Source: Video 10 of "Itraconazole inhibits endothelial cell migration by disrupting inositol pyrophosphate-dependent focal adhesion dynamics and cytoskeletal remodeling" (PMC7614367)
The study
The authors treat cultured human endothelial cells and mouse embryonic fibroblasts (MEFs) with itraconazole, which is being repurposed as an anti-angiogenic agent. They examine focal adhesions, the actin cytoskeleton and cell movement, and ask whether the enzyme IP6K1, which makes the signalling molecule 5-InsP7, is involved.

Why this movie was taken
It is one of four matching movies of GFP-expressing MEFs, wild type or IP6K1 knockout, each given itraconazole or the solvent DMSO. This one is wild type, treated with 3 µM itraconazole for 24 h. GFP (green) is overexpressed to make the cell visible; it does not report actin or adhesions. The paper names no red marker for this movie, so the small red patch at the right edge is unexplained. Single panel, confocal microscope, one picture per minute for 30 min; no clock or scale bar is visible in the frames shown.

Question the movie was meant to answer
How do the outline, protrusions and position of a wild-type cell treated with itraconazole behave over half an hour?

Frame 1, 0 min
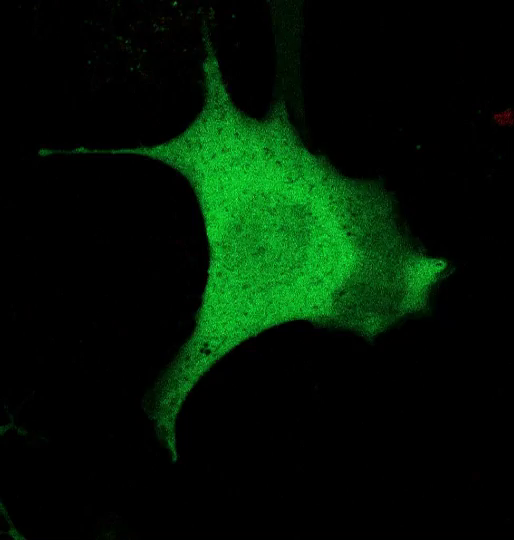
This fibroblast is held in a tug of war between the adhesions that anchor it and the actomyosin tension that pulls it inward. In fibroblasts generally, actin polymerisation pushes out a thin lamella, integrin-based focal adhesions grip the substrate beneath it, and myosin II contraction pulls the body forward while rear adhesions let go. Earlier work links IP6K1 and its product 5-InsP7 to adhesion signalling and migration. This wild-type cell still has the enzyme, so the movie asks how it moves after 24 h in itraconazole; a drug effect can be judged only against the DMSO and knockout movies.

The cell is spread and multipolar. Smooth concave edges span its narrow extensions, the shape expected of a contractile cortex strung between anchored points. One process is drawn into a long thread with a slightly swollen tip, probably a retracting tail still attached at its end, though a single frame cannot show direction. Opposite it, a broad sheet holds much less GFP per area, so it is probably a thin lamella; its brighter outer corner is thicker, perhaps a ruffle or fold. GFP fills the cytoplasm and the slightly dimmer nucleus, while small dark spots are probably organelles or vesicles that exclude it.

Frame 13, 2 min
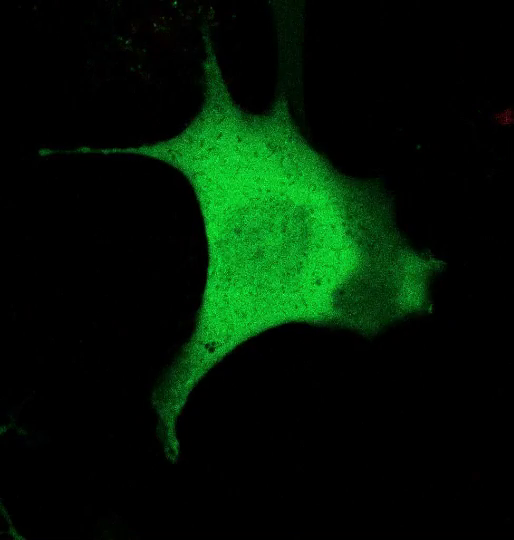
The cell is reworking its margins while its body and main anchorages hold. At the outer corner of the lamella, the thick, looped tip seen at the start has thinned to a short spike by 2 min, and the edge beside it now curves inward between two points. A fold or ruffle that rises and collapses within minutes fits this better than a stable thickening, with actin pushing the membrane out and tension drawing it back between the adhesions that probably hold the points.

The lower process does something similar. Its thin side flange raises a brief bright rim at 1 min, then lies slightly further in at 2 min, while the pointed tip becomes a small rounded loop, probably curled membrane. The long thread keeps its tip in place and has not shortened, so if it is a retracting tail, it is still anchored. The body looks brighter and the lamella dimmer, but a small focus shift could do this, so GFP need not have moved between them.

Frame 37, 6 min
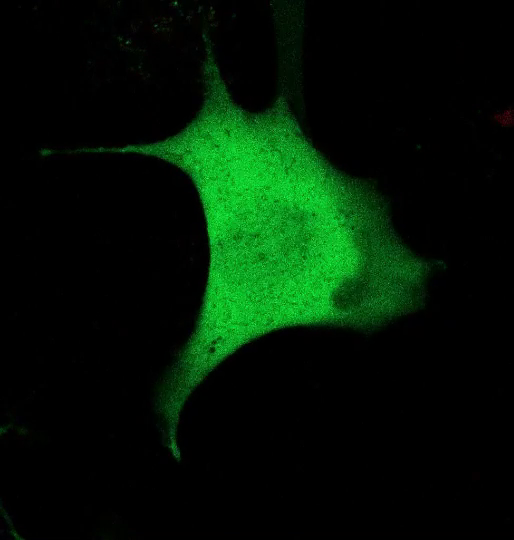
The lamella is evening out its thickness while its anchorage points hold. The thick region behind its outer corner shifts slightly inward by 3 min, shrinks toward the lower corner by 4 min, and has merged into a more even sheet by 6 min. GFP also spreads into the dim zone, leaving a small dark pocket against the cell body, probably the thinnest part of the sheet. This supports a fold or ruffle settling back, with its cytoplasm spreading through the lamella, though a small focus change could add to the evenness. Little new ground is gained: the outer spike stays, and the lower corner of the edge sits slightly further in.

At the lower process, the loop is gone by 3 min, leaving a thin, nearly straight tip with a slight hook at 6 min. Its end has not moved, so curled membrane was probably drawn in over a fixed attachment. The thread also keeps its length and tip, so neither process has released.

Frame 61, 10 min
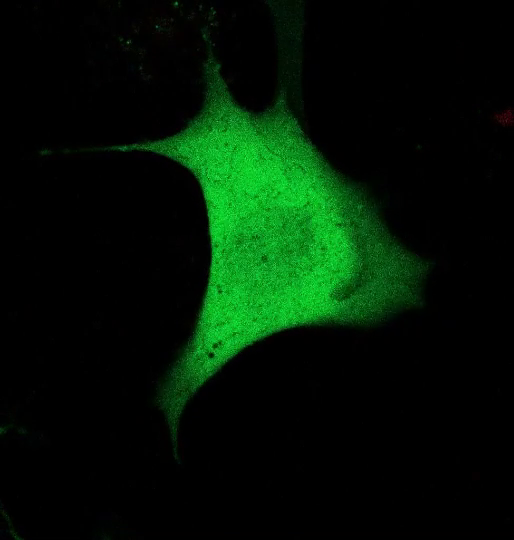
The cell is trimming its thin margins while its main attachments hold. The lamella's outer spike shortens by 8 min and is nearly gone at 10 min, leaving a blunt corner, and the stepped upper edge smooths into a straighter line. Cortical tension has probably drawn in membrane that actin no longer pushed out or adhesions no longer held, though the thinnest parts all look dimmer, so a small focus shift may exaggerate the loss.

Behind this edge, the dark pocket narrows steadily to a slit, so cytoplasm is still probably filling the thinnest part of the sheet, without any forward gain by its edge.

At the lower process, the side flange pulls in to a small corner and the tip briefly brightens near 8 min, perhaps as membrane gathers, then becomes a fine point. Its end, like the fainter thread's tip, stays put. Tension is therefore reshaping the cell between fixed points, with no clear body movement so far.

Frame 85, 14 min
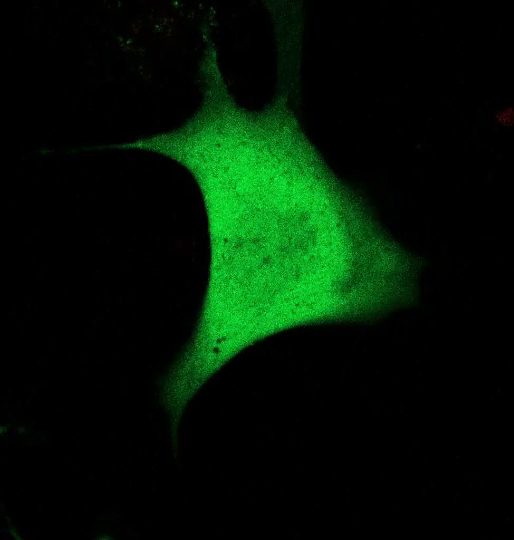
The cell keeps rearranging its thin margins and still barely travels. In the lamella, the dark slit against the cell body shortens and fades from about 12 min and is only a faint notch by 14 min, so cytoplasm has probably almost filled the thinnest part of the sheet. The outer edge nevertheless ends slightly further in, and its upper and lower flanks draw in with it, which fits tension matching or slightly outweighing actin-driven protrusion there.

The upper process behaves differently: from 12–13 min a faint veil of membrane widens its outer side, probably a small local ruffle or flange, while its shaft stays in place. The lower process briefly brightens at its tip at 12–13 min, then fades, and its nearby vesicles sit slightly closer to the body.

The lower tip and the thread dim together, and so do the fine processes of another cell nearby, while the nucleus keeps its contrast with the cytoplasm. Thin parts close to the substrate are therefore probably dropping below the focal plane, and their fading need not mean release or retraction.

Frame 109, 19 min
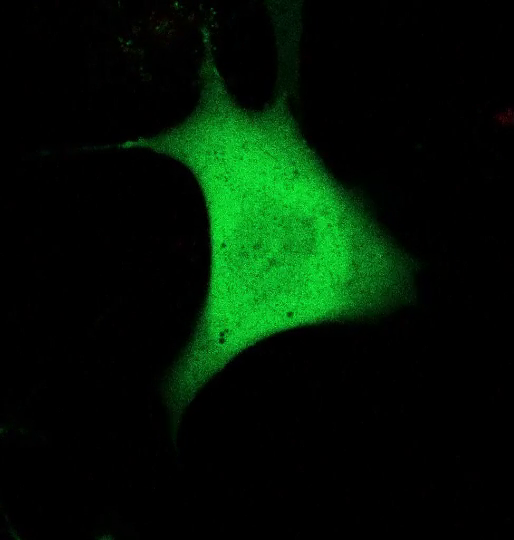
The cell is still pulling on fixed points, and material now moves along the base of the long thread. Where the thread meets its broader root, a small bright swelling appears by 16 min, lengthens a short way along the thread, condenses into a compact knot by about 18 min and has begun to slide back toward the body by 19 min. Membrane and cytoplasm have probably bunched there, through local folding or slack drawn from the thread. The thread beyond looks fainter, but its tip is still visible in place, so it has not let go.

Inside this held outline the nucleus is not still. Its dark internal spots show that it has turned a little and eased toward the lamella, by about a tenth of its width since the start. Cytoskeletal forces can shift a nucleus without moving the adhesions, but the movie does not show which act here.

On the upper process, the outer veil is widest near 16 min and then draws in, while a fine bright line runs along the opposite margin. In the lamella, the dark slit is gone by about 17 min, while the outer edge and especially the lower corner lie further in. Filling has brought no advance.

Near the lower process, the vesicle cluster moves steadily toward the body while the edges around it barely shift, which favours transport or cytoplasmic flow over the whole process being pulled in.

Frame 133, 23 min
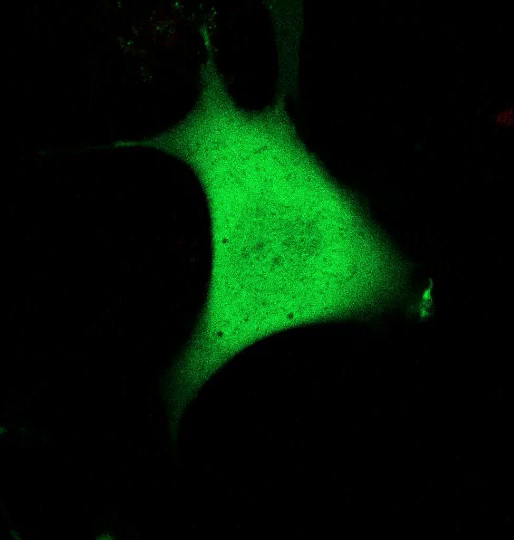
The lamella, which had been losing ground, now shows its most abrupt change, at its lower outer corner. A fine, bright, curved strand appears there by 21 min, a small loop sits at its outer end by 22 min, and by 23 min a compact upright fold lies just beyond the faded edge. A very dim sheet surrounds the strand and loop at 21–22 min and joins them to the lamella, so this is most likely a fast actin-driven ruffle or thin protrusion that curls back, like the looped tip at the start. A GFP-bright fragment drifting in and sticking is much less likely.

Behind it, the step in brightness between body and lamella softens, so thick cytoplasm probably reaches further into the inner sheet while its outer margin thins or lies out of focus.

The knot at the thread's base was not lasting: it slides on toward the body and merges into the broad root by about 21 min. A new bright streak then forms farther out along the thread at 22–23 min. This looks like a second round of bunching at the same site, not outward spread of the first. The thread's tip stays in place. The nucleus keeps inching toward the lamella, though the main extensions still hold their positions.

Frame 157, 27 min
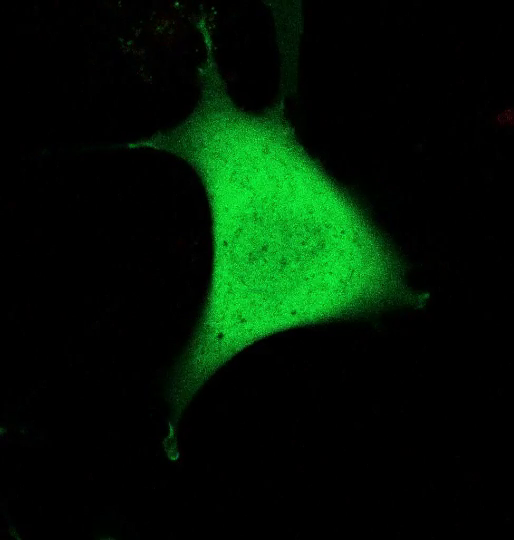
The fold at the lamella's lower corner behaves like part of the cell, folding and then settling back. It brightens into a forked shape at 24 min, crumples by 25 min and fades from 26 min, leaving a small spur joined to the body by a dim bridge at 27 min. That link confirms a ruffle whose membrane was drawn back, probably by cortical tension. A second, much fainter projection on the lamella's lower margin comes and fades over the same minutes. The sheet behind them brightens slightly, again without forward gain.

The lower process then curls similarly: its tip brightens at 26 min and becomes a rounded loop by 27 min, recalling the one at 2 min. Its end stays about where it was, so membrane is probably folding over a lasting attachment. Nearby thin margins stay dim, so a return of focus alone would not explain it; the loop probably rises off the substrate.

The new streak at the thread's base condenses, is brightest near 25 min, and slides toward the body by 27 min, as the first knot did. Material is probably being pulled inward along the thread in repeated rounds, while a very faint tip at the far end is still in its original place.

The nucleus has now moved toward the lamella by nearly a fifth of its width since the start, while the anchored ends of the cell have hardly shifted.

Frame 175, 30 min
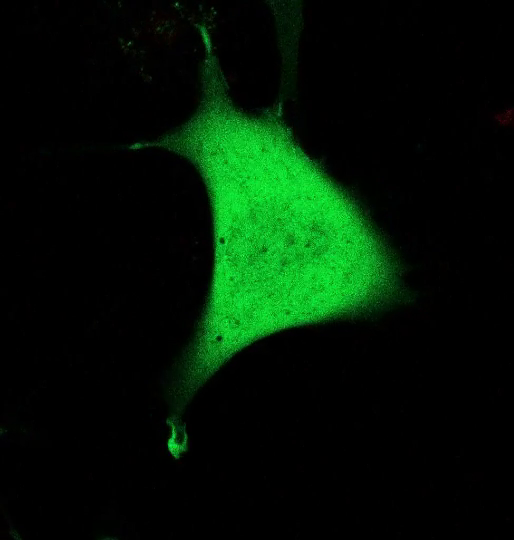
The lower process is making the cell's most active ruffle while its attachment holds. The loop from 27 min widens, bulges sideways into a rounded ring at 29 min, then tightens by 30 min into a brighter, narrower fold, with its far end almost unmoved. The centre stays dark, although cytosolic GFP would fill an ordinary bleb, so this is more likely curled or cup-like membrane, with actin probably raising the rim and tension drawing it in. Fluid uptake by such a cup is possible but not shown.

At the lamella's lower corner, the spur fades by 28 min and is nearly gone by 30 min, so that ruffle too left no new ground. The upper process's tip, which had been brightening, is now a smooth, curved band. The shorter process beside it gains a bright tip as a dark gap stands between its flank and a neighbouring cell's dim process. The streak at the thread's base almost vanishes at 28 min and a knot re-forms at 29–30 min, with a very dim thread still beyond it, which argues against release.

Over half an hour, this cell reworked and lost thin margin, mostly from the lamella, while its nucleus moved about a fifth of its width toward that sheet and turned slightly. The main extensions stayed. Whether itraconazole limits its travel cannot be judged from this cell alone.

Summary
This fibroblast probably holds its shape by balancing adhesion at a few points against actomyosin tension, while actin briefly pushes out thin membrane. GFP shows cytoplasm only, so these forces are inferred. At 0 min the cell is multipolar, with a broad, thin lamella opposite a long thread. The lamella's looped outer corner collapses to a spike by 2 min, and the spike is nearly gone by 10 min. GFP fills the dark pocket behind it by about 17 min, yet the lamella's edge keeps drawing inward. A fold appears at its lower corner at 21–24 min and has almost vanished by 30 min. The lower process loops near 2 min and again at 27–30 min, with its end nearly fixed. At the thread's base, bright material bunches at 16–18 min and slides into the body by about 21 min; a second streak does the same at 22–27 min and another knot forms at 29–30 min. Meanwhile the nucleus turns, by roughly 15–35°, and its centre moves about a fifth of its width toward the lamella. The thread, the lower tip and another cell's fine processes dim together, so the focal plane has probably risen, exaggerating some of the thinning, filling and loss of edge.

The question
The movie answers the descriptive question mostly clearly, but the drug question not at all. Between 0 and 30 min the cell keeps its main extensions, but it is not wholly still: nucleus and thick cytoplasm ease into the lamella, and the opposite concave edge moves slightly the same way. The stepped lamella becomes a smaller, blunter triangle, with its dim, thin zone shrinking by about two thirds. The whole outline loses roughly a tenth to a fifth of its area, depending on how faint an edge is counted, and gains only about 4% new ground. Its protrusions are short-lived (0–2, 21–26 and 27–30 min). The true position of the dim outer edge is the least certain part.

In the matching wild-type DMSO movie the cell ruffles over a broad front, covers new ground equal to about a fifth of its area and releases a long tail after about 22 min, so it visibly travels. That contrast fits weaker protrusion and tail release with itraconazole. However, the knockout DMSO cell also mainly loses ground, and each condition is one cell, so neither the drug nor IP6K1 can be credited.

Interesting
The lamella fills from the body while its edge withdraws (0, 6, 14, 23 and 30 min). Tension may be thickening the sheet as protrusion fails, or the thick body may be moving into it behind the nucleus. The brightening is clear, but thickening is only moderately likely because focus probably drifted. Z-stacks with a membrane dye and fixed reference beads would separate these.

The nucleus moves and turns inside a cell whose anchored ends stay put. The motion is clear, its cause a guess: actomyosin and microtubule motors can both move nuclei, with roles that differ between cell lines (PMC3972233). IP6K1 supports dynein-driven transport (PMC5095903), so nuclear tracking in all four conditions, with myosin II or dynein inhibited, would be informative.

Ruffles recur at tips that seem anchored (lower process 2 and 27–30 min; lamella corner 0 and 21–26 min). Adhesions that persist under the tips may localise actin assembly, or membrane may curl where it cannot spread. The recurrence is clear, the cause a guess. Imaging LifeAct with paxillin would test it, and fluorescent dextran would show whether the cups take up fluid.

A few round, GFP-excluding compartments stand out, including a cluster that hardly moves for 12 min and then travels from the lower process toward the body (about 12–23 min). They could be macropinosomes or enlarged lysosomes; in endothelial cells itraconazole traps cholesterol in late endolysosomes (PMC6562524). My confidence in their identity is low. LAMP1, dextran and filipin staining, with DMSO controls, would test this.

